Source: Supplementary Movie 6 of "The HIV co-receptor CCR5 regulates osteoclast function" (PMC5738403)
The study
The authors culture osteoclasts and their bone marrow precursors from Ccr5-deficient and wild-type littermate mice, and compare how the cells form, attach, move and resorb bone.

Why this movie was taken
It is part of a chemotaxis assay in a chamber slide with a gradient of M-CSF, a growth factor for osteoclast precursors. This movie shows Ccr5-deficient cells; a companion movie shows wild-type cells. The file description calls them osteoclasts, but the text and methods say bone marrow cells or bone marrow macrophages. Single panel, an IMARIS tracking display without the cell image. White spheres appear to mark tracked cell positions; lines are their tracks, coloured by time (key at lower right, purple/blue early to red late). Whole tracks are drawn from the first frame, so follow the spheres for movement. The methods give one image per minute for 1.5 h, ×10 objective; how movie frames map to this is unsure. Gradient direction is not labelled. Scale bar 100 µm.

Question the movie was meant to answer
How do Ccr5-deficient cells move in an M-CSF gradient, in what direction and how fast?

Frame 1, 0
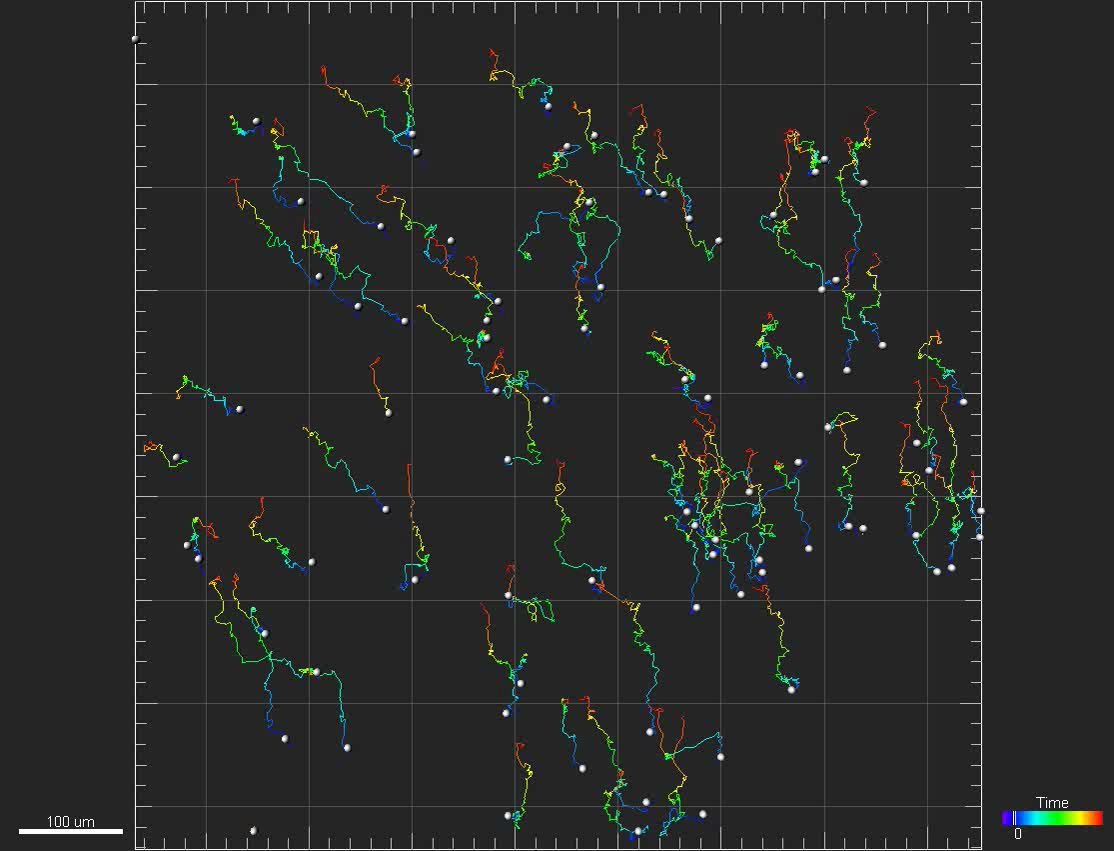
The tracked cells are Ccr5-deficient cells of the osteoclast lineage in an M-CSF gradient, probably mononuclear marrow macrophages rather than mature osteoclasts. In macrophages generally, M-CSF activates the receptor c-Fms; PI3K and Rho-family GTPases reorganise actin, with Rac acting at the protruding front [PMC3261183], while adhesions give grip and Rho signalling helps retract the rear [PMC4848558]. A cell chemotaxes when it biases this cycle toward the side with more ligand. CCR5 is a Gi-coupled receptor for CCL3, CCL4 and CCL5, and CCL4 promotes migration of osteoclast precursors [PMC5931580], so the experiment asks whether speed or direction changes without CCR5.

The cells are not at their starting positions: the time key's cursor already stands about a tenth along, roughly 11 minutes in at one image per minute, and many have an early-coded stretch of path behind them. Their paths, drawn whole, mostly end toward the same side of the field, so these cells will evidently keep a directional bias without CCR5. Many paths span roughly 50–150 µm, averaging around 1 µm/min if they cover 90 minutes. They zigzag, and some cells barely leave home, suggesting a biased walk that varies between cells. The unlabelled gradient leaves its sign unknown, and fluid flow or stage drift could add to the shared heading; any CCR5 effect needs the wild-type companion.

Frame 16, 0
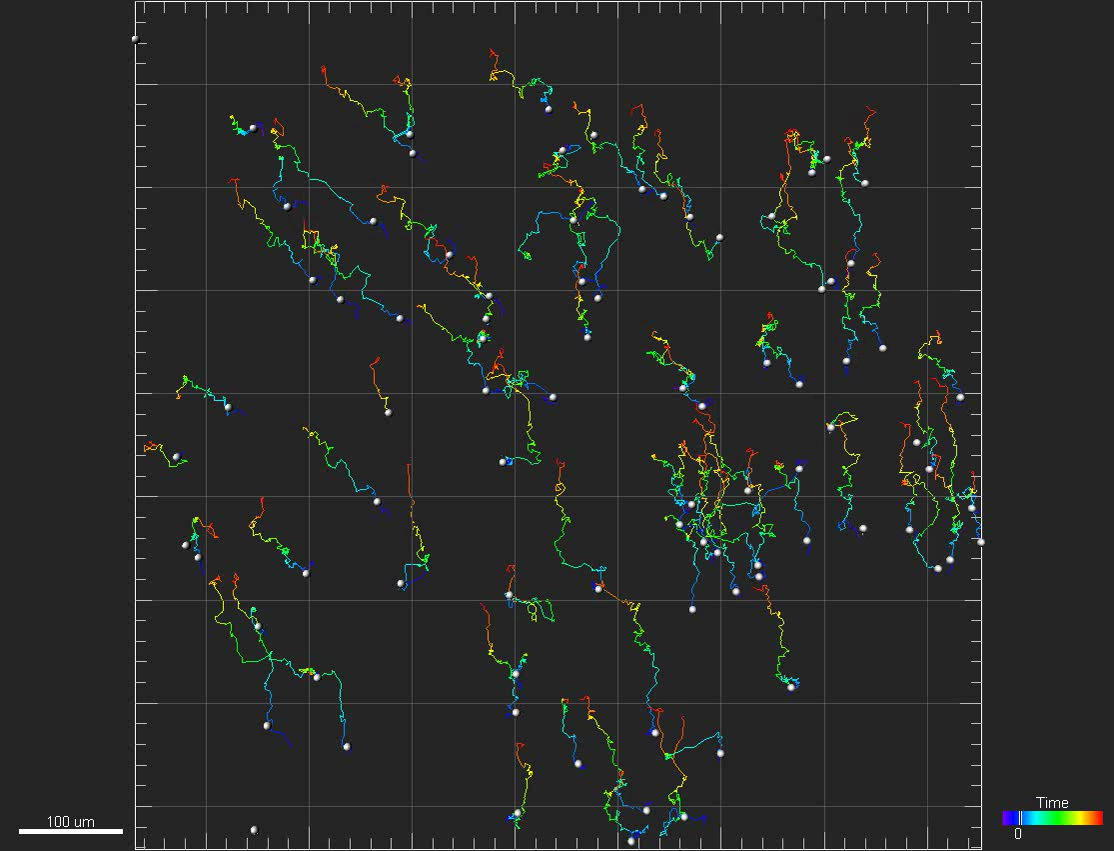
The Ccr5-deficient cells are motile, but as a population they gain no ground: over about 6 minutes some shift about 10–20 µm, while many neighbours move only a few micrometres or stay put. Of the 29 that shift more than 8 µm, nine advance toward their eventual shared heading, nine step back and eleven go mostly sideways, leaning toward one side of the field. The forward bias is therefore not expressed here, although movement itself is.

Probably competing actin protrusions are not yet ranked by c-Fms signalling, and differences in adhesion or M-CSF response could set who moves. Some nearly still cells sit at the base of path segments coded for later times, suggesting delayed departure, although late tracking could look the same.

Because still cells lie among moving ones, uniform stage drift cannot explain this motion; flow pushing loosely attached cells remains possible. The key's cursor moves from about 11% to 17%, so at one image per minute the fastest cells average about 4 µm/min.

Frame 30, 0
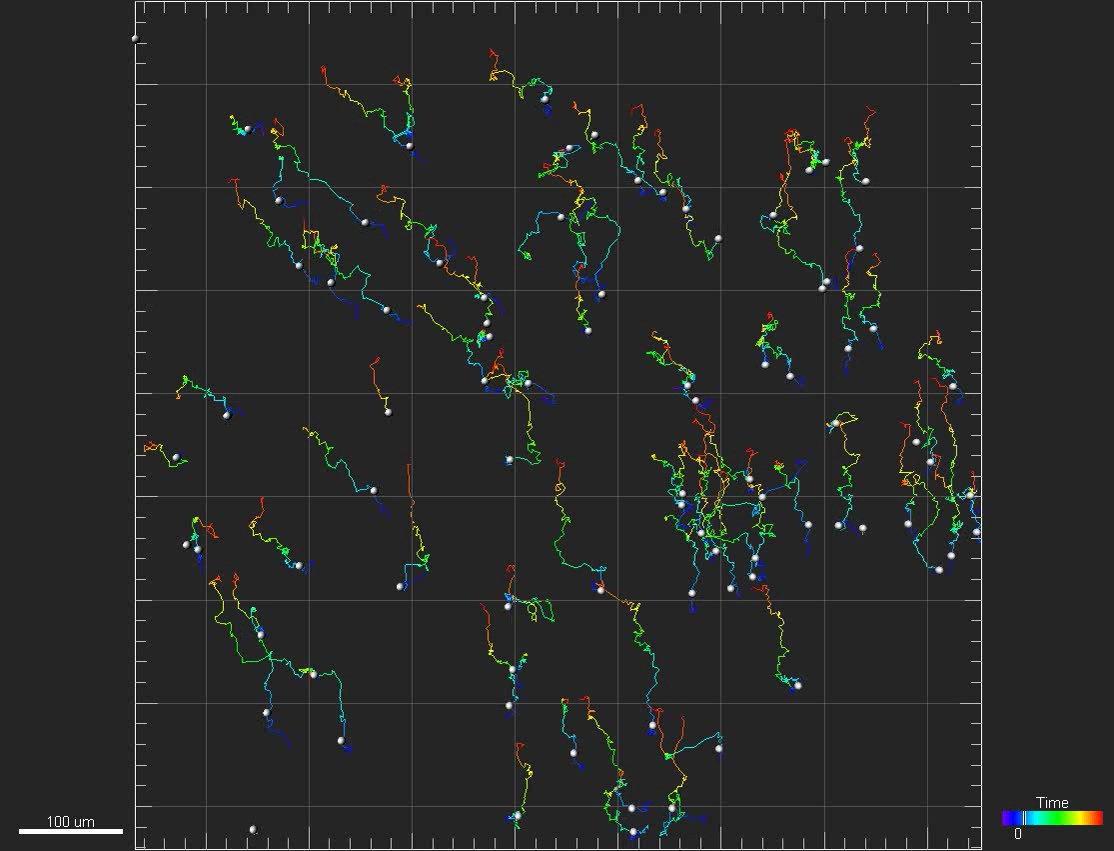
The population bias is now emerging: many of the Ccr5-deficient cells that move advance toward their eventual shared heading, typically by 5–20 µm, whereas their previous steps were scattered. Probably M-CSF signalling through c-Fms is holding Rac-driven protrusion on one side for longer, so successive steps add up.

Steering is still loose. The fastest cell glides about 45 µm sideways and backward into the crowded group, and a few others step back by 5–10 µm. Neighbours leaning diagonally in one region while cells elsewhere go straighter could reflect local differences in the cue or flow. Fast movement without CCR5 is therefore possible, but speed and direction are not tightly coupled: the motor can run while the compass points elsewhere, perhaps because of cell-cell contact or random protrusion.

Several cells stay within a micrometre or two, probably firmly adherent or poorly polarised. These diverging paths again argue against uniform drift. The cursor advances about 4%; at one image per minute the dash averages about 9 µm/min for 5 minutes, against roughly 2–3 for most clear movers.

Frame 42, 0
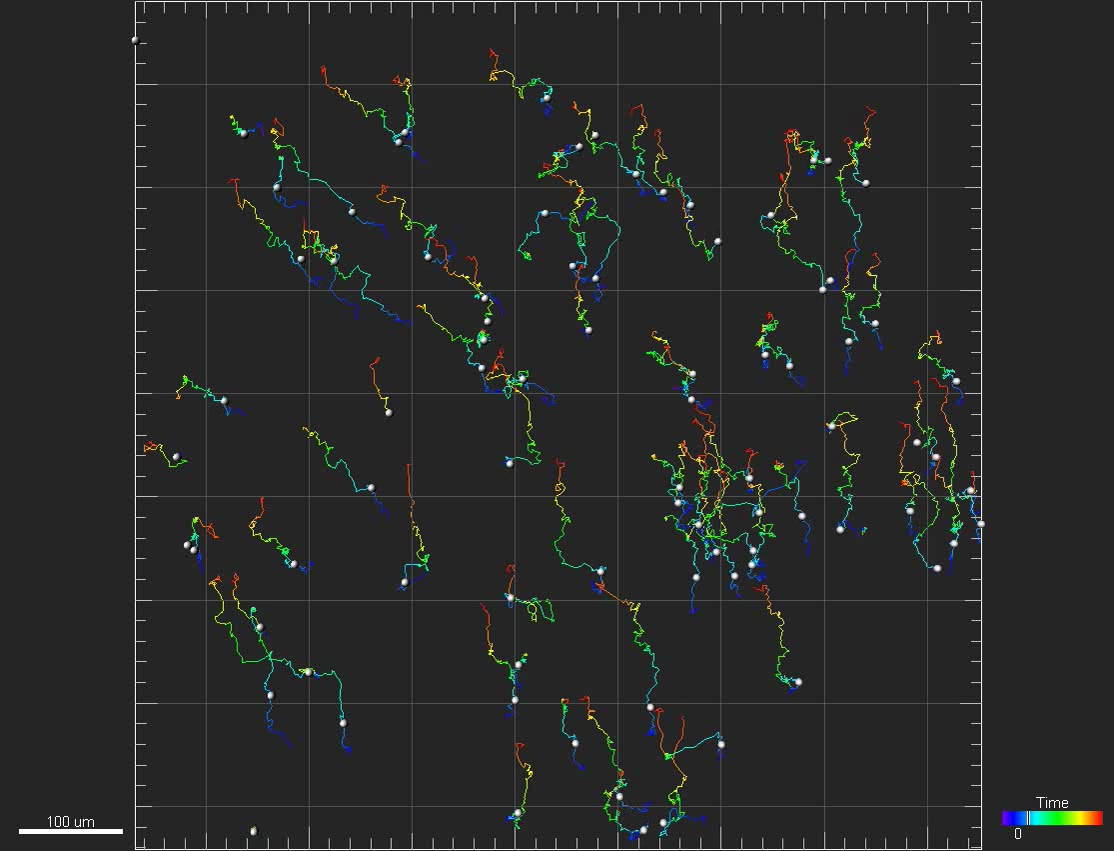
The Ccr5-deficient cells now hold their bias more consistently: most movers advance toward the shared heading by about 5–20 µm in some 4 minutes, and clear reversals are few. Cells at the rear of the crowded group and others far from any neighbour progress similarly, so crowding is not needed for this bias. Probably c-Fms signalling keeps renewing actin protrusion on the favoured side while myosin pulls up the rear, and this can evidently run without CCR5.

Guidance still lapses in individual cells. The cell that dashed into the crowded group goes on retreating for another 15 µm before slowing, so its off-axis front outlasts one interval, and a cell in the lower cluster backs up by about the same. Contact or a winning side protrusion could explain either.

Many cells stay parked beside movers, consistent with strong adhesion or weak polarity, although late-starting tracks remain possible. A few positions appear or vanish, which reflects track gaps or endings rather than proven cell loss.

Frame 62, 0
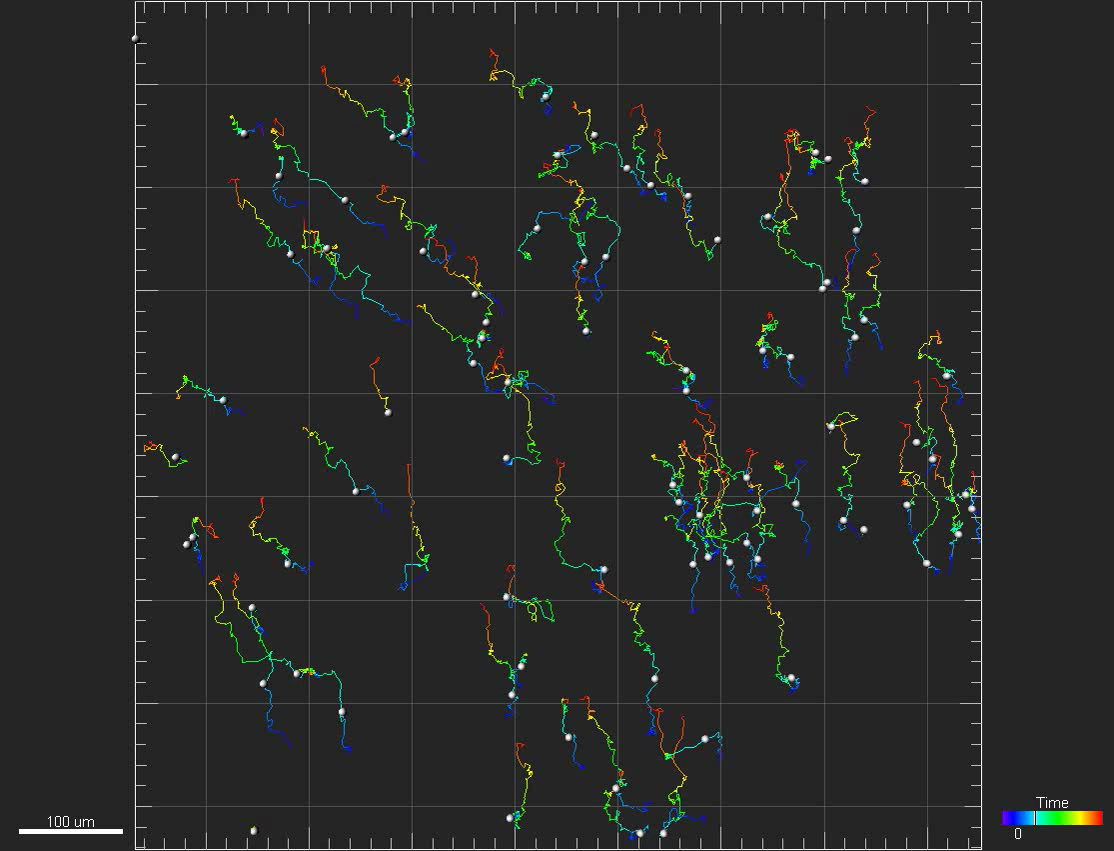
The Ccr5-deficient cells keep migrating with the same bias, mostly advancing 5–15 µm. The fastest now moves nearly straight along the shared heading: a cell below the crowded group covers about 28 µm. Fast movement can therefore also be well steered without CCR5, probably when one Rac-driven front persists and myosin retracts the rear promptly.

The cue does not fully override local polarity. Among three cells of the same region beyond the crowded group, one advances about 23 µm, one slides a similar distance sideways and one retreats about 15 µm. Such divergence fits competing protrusions or cell contact better than flow dragging everything together. Parked cells persist, and two new positions are tracking starts, not necessarily arrivals.

The key's cursor moves roughly 7% along, about 7 minutes at one image per minute, so typical movers travel about 1–2 µm/min and the fastest about 4.

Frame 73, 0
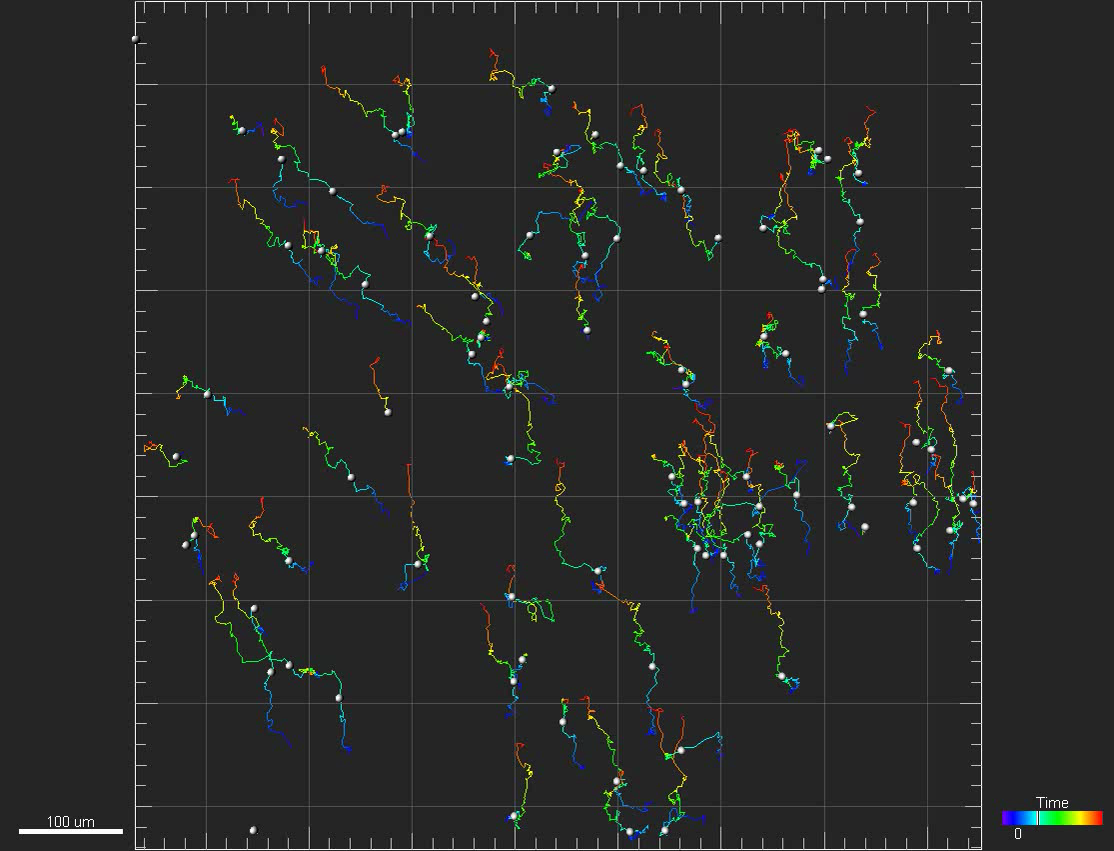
The Ccr5-deficient cells continue their biased migration with no sign that the cue response is fading: most movers gain another 6–17 µm, mainly toward the shared heading, in the lower cluster, the crowded group and among isolated cells alike. In macrophages generally, ligand receptors adapt but a standing gradient can keep renewing the front, so sustained bias would fit a lasting M-CSF difference across each cell.

The fastest cell, in the lower cluster, instead runs about 25 µm sideways and slightly backward. Fast off-axis runs therefore recur in different cells, probably when a self-reinforcing Rac-driven front persists despite the cue; brief contact guidance is another possibility. On the far side of the field, one cell backs up about 11 µm while its neighbours advance, which again argues against bulk flow.

Several cells remain parked. The newly marked positions lie on existing paths, so they show tracking starts or resumptions, not arrivals. The key's cursor advances only about 3–4%, too coarse for a firm speed.

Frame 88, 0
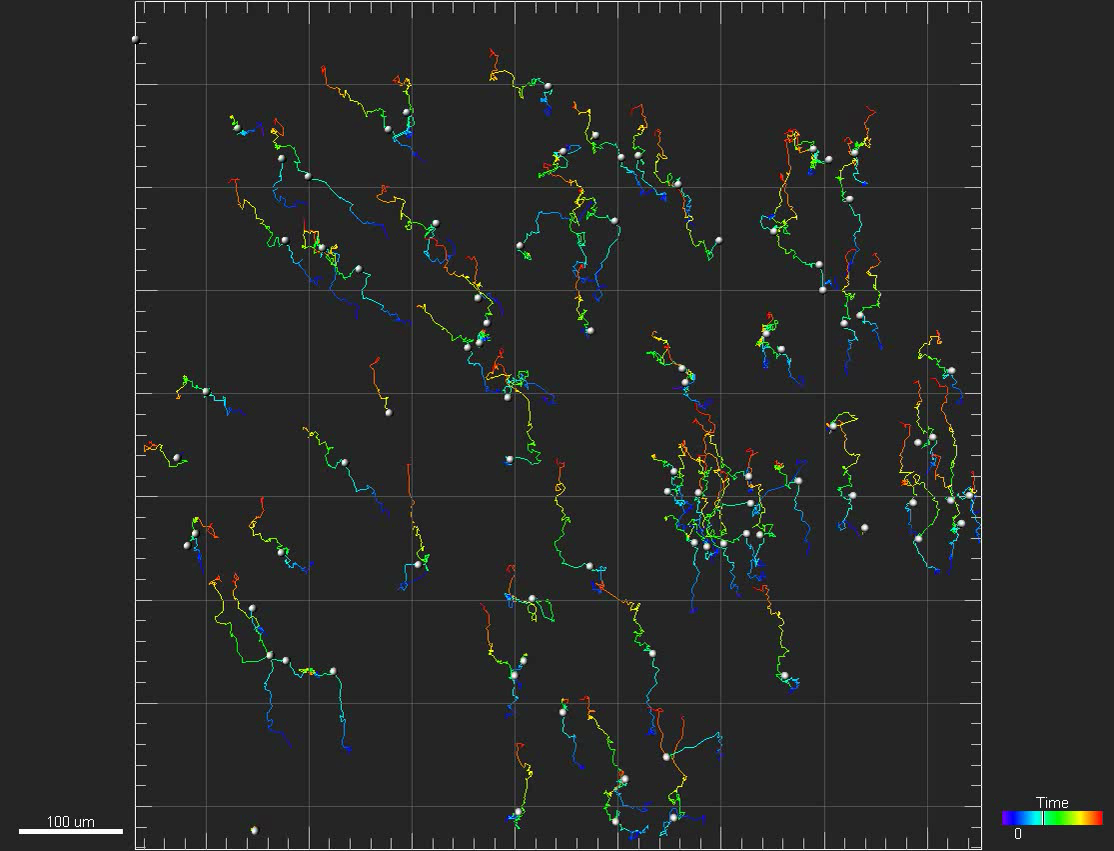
The Ccr5-deficient cells keep their directional bias. The three longest runs, each about 25–27 µm, belong to well-separated cells, and all follow the local heading. Persistent Rac-driven fronts are therefore often aligned with the cue without CCR5, so the earlier looseness between speed and steering looks like a feature of particular cells.

The sideways runner in the lower cluster still travels off-axis, adding about 15 µm. Its wrong-way front thus outlasts one interval, which fits self-reinforcing polarity better than a brief protrusion. Another cell, between that cluster and the crowded group, slides about 20 µm in the opposite sideways direction, so a shared cross-flow is unlikely. A few cells slip back about 10 µm.

Many cells barely move. One isolated, motionless cell is already being tracked at the base of a path coded for later times, favouring delayed departure over late tracking there. It may be strongly adherent or not yet polarised. The cue's sign remains unknown.

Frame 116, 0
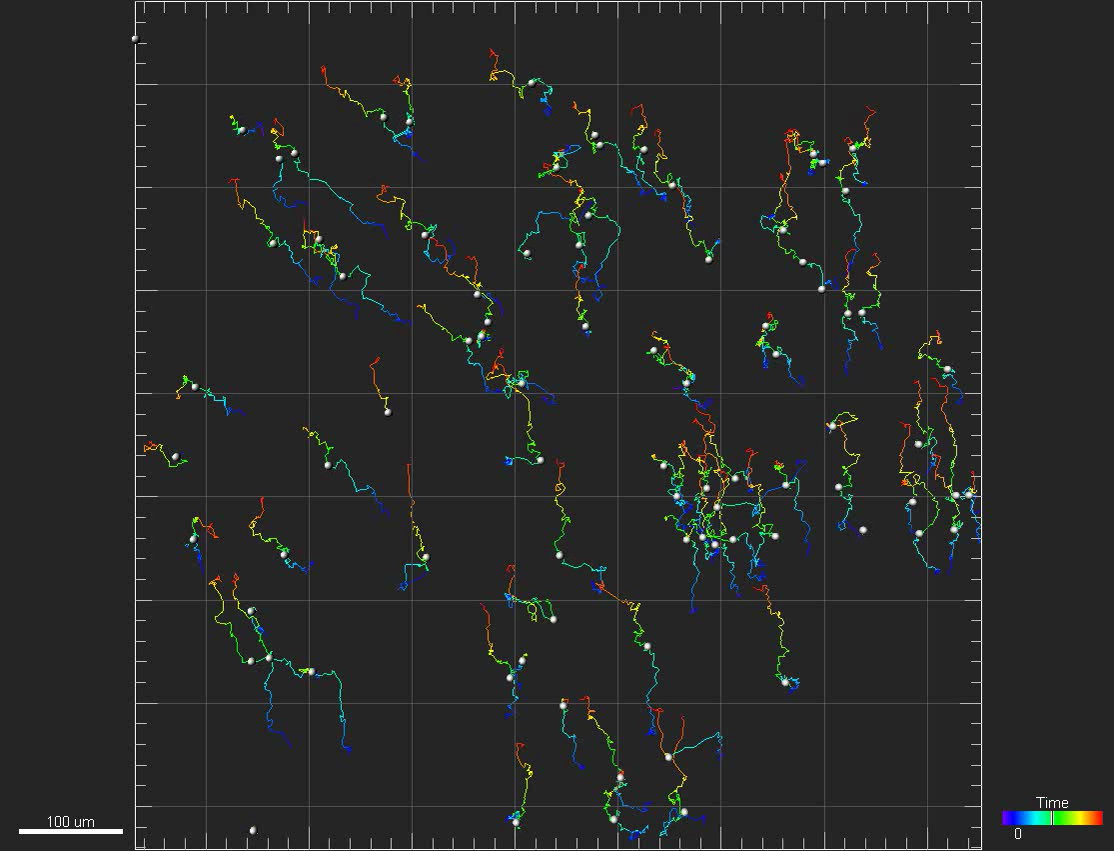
The Ccr5-deficient cells stay motile but almost stop gaining ground: over about 10 minutes the moving cells average under 0.1 µm/min along the shared heading, against about 1 µm/min just before, and about a quarter lose more than 3 µm. The lapse is field-wide, in the crowded group, along the diagonal paths and elsewhere. Among the largest displacements, about 27–32 µm, most are mainly sideways, more often toward one side but with a few opposed, and one also loses ground; a cell in the diagonally moving region still follows its heading.

Persistence has limits. The lower-cluster sideways runner has stopped, and a cell in the crowded group runs sideways early, then nearly stalls. Probably an off-axis Rac-driven front collapses or meets a neighbour. A late-starting cell begins by retreating about 20 µm, so its departure does not require correct orientation.

Opposed runs beside parked cells argue against drift. A lapse shared by so many separate cells suggests a common influence, such as a change in the cue or in flow over loosely attached cells, rather than independent errors. It cannot be assigned to CCR5 from this movie alone.

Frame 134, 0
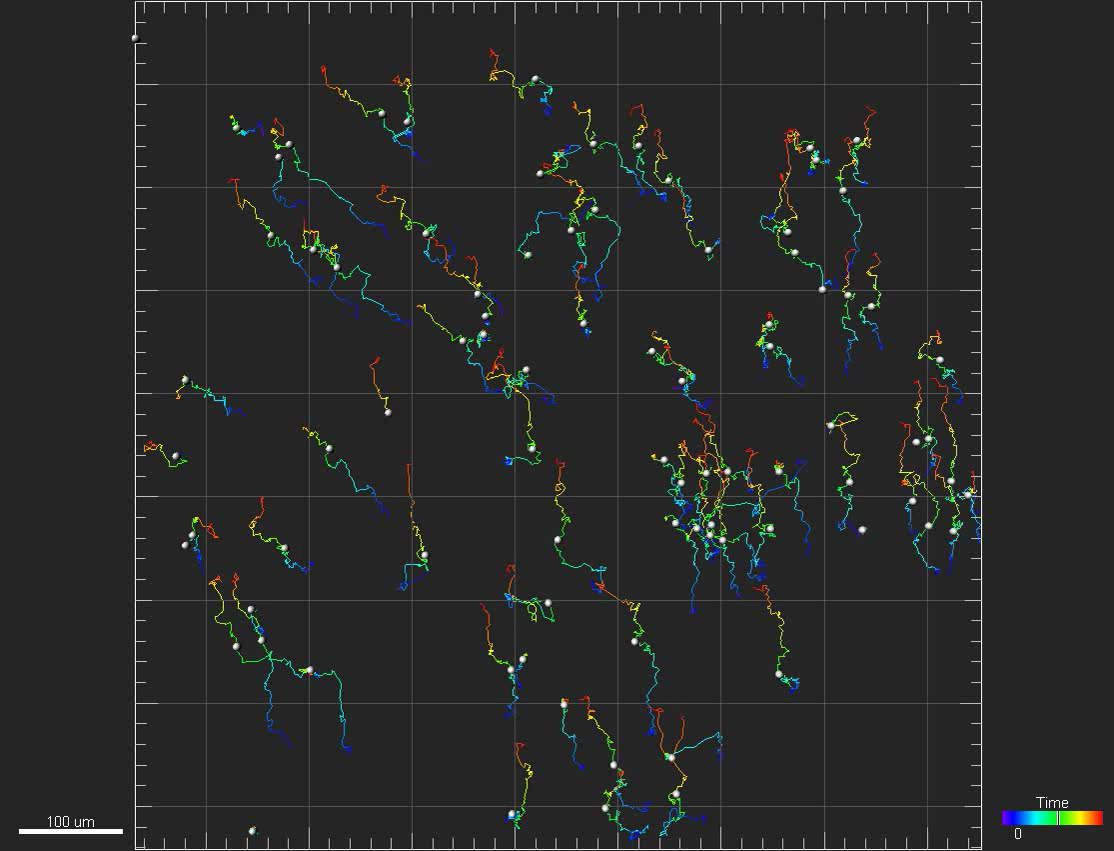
The Ccr5-deficient cells regain their steering together: most movers advance about 7–20 µm along the shared heading in some 6 minutes, in the crowded group, along the diagonal paths and among isolated cells, and mean forward progress returns to about 0.9 µm/min. The longest runs are about 18–20 µm, roughly 3 µm/min, the same pace as the longest runs of the previous, longer interval. What recovers is therefore direction rather than speed, and the guidance cue still works about halfway along the time key. Probably c-Fms signalling re-biases the front once an off-axis protrusion collapses.

Lapses remain. One cell far from the crowd slides about 16 µm sideways, and one inside the crowded group backs up by a similar distance. Many cells hardly move, so adhesion or weak polarity still probably limits them. At one image per minute, typical movers travel roughly 2 µm/min, with no sign of general slowing.

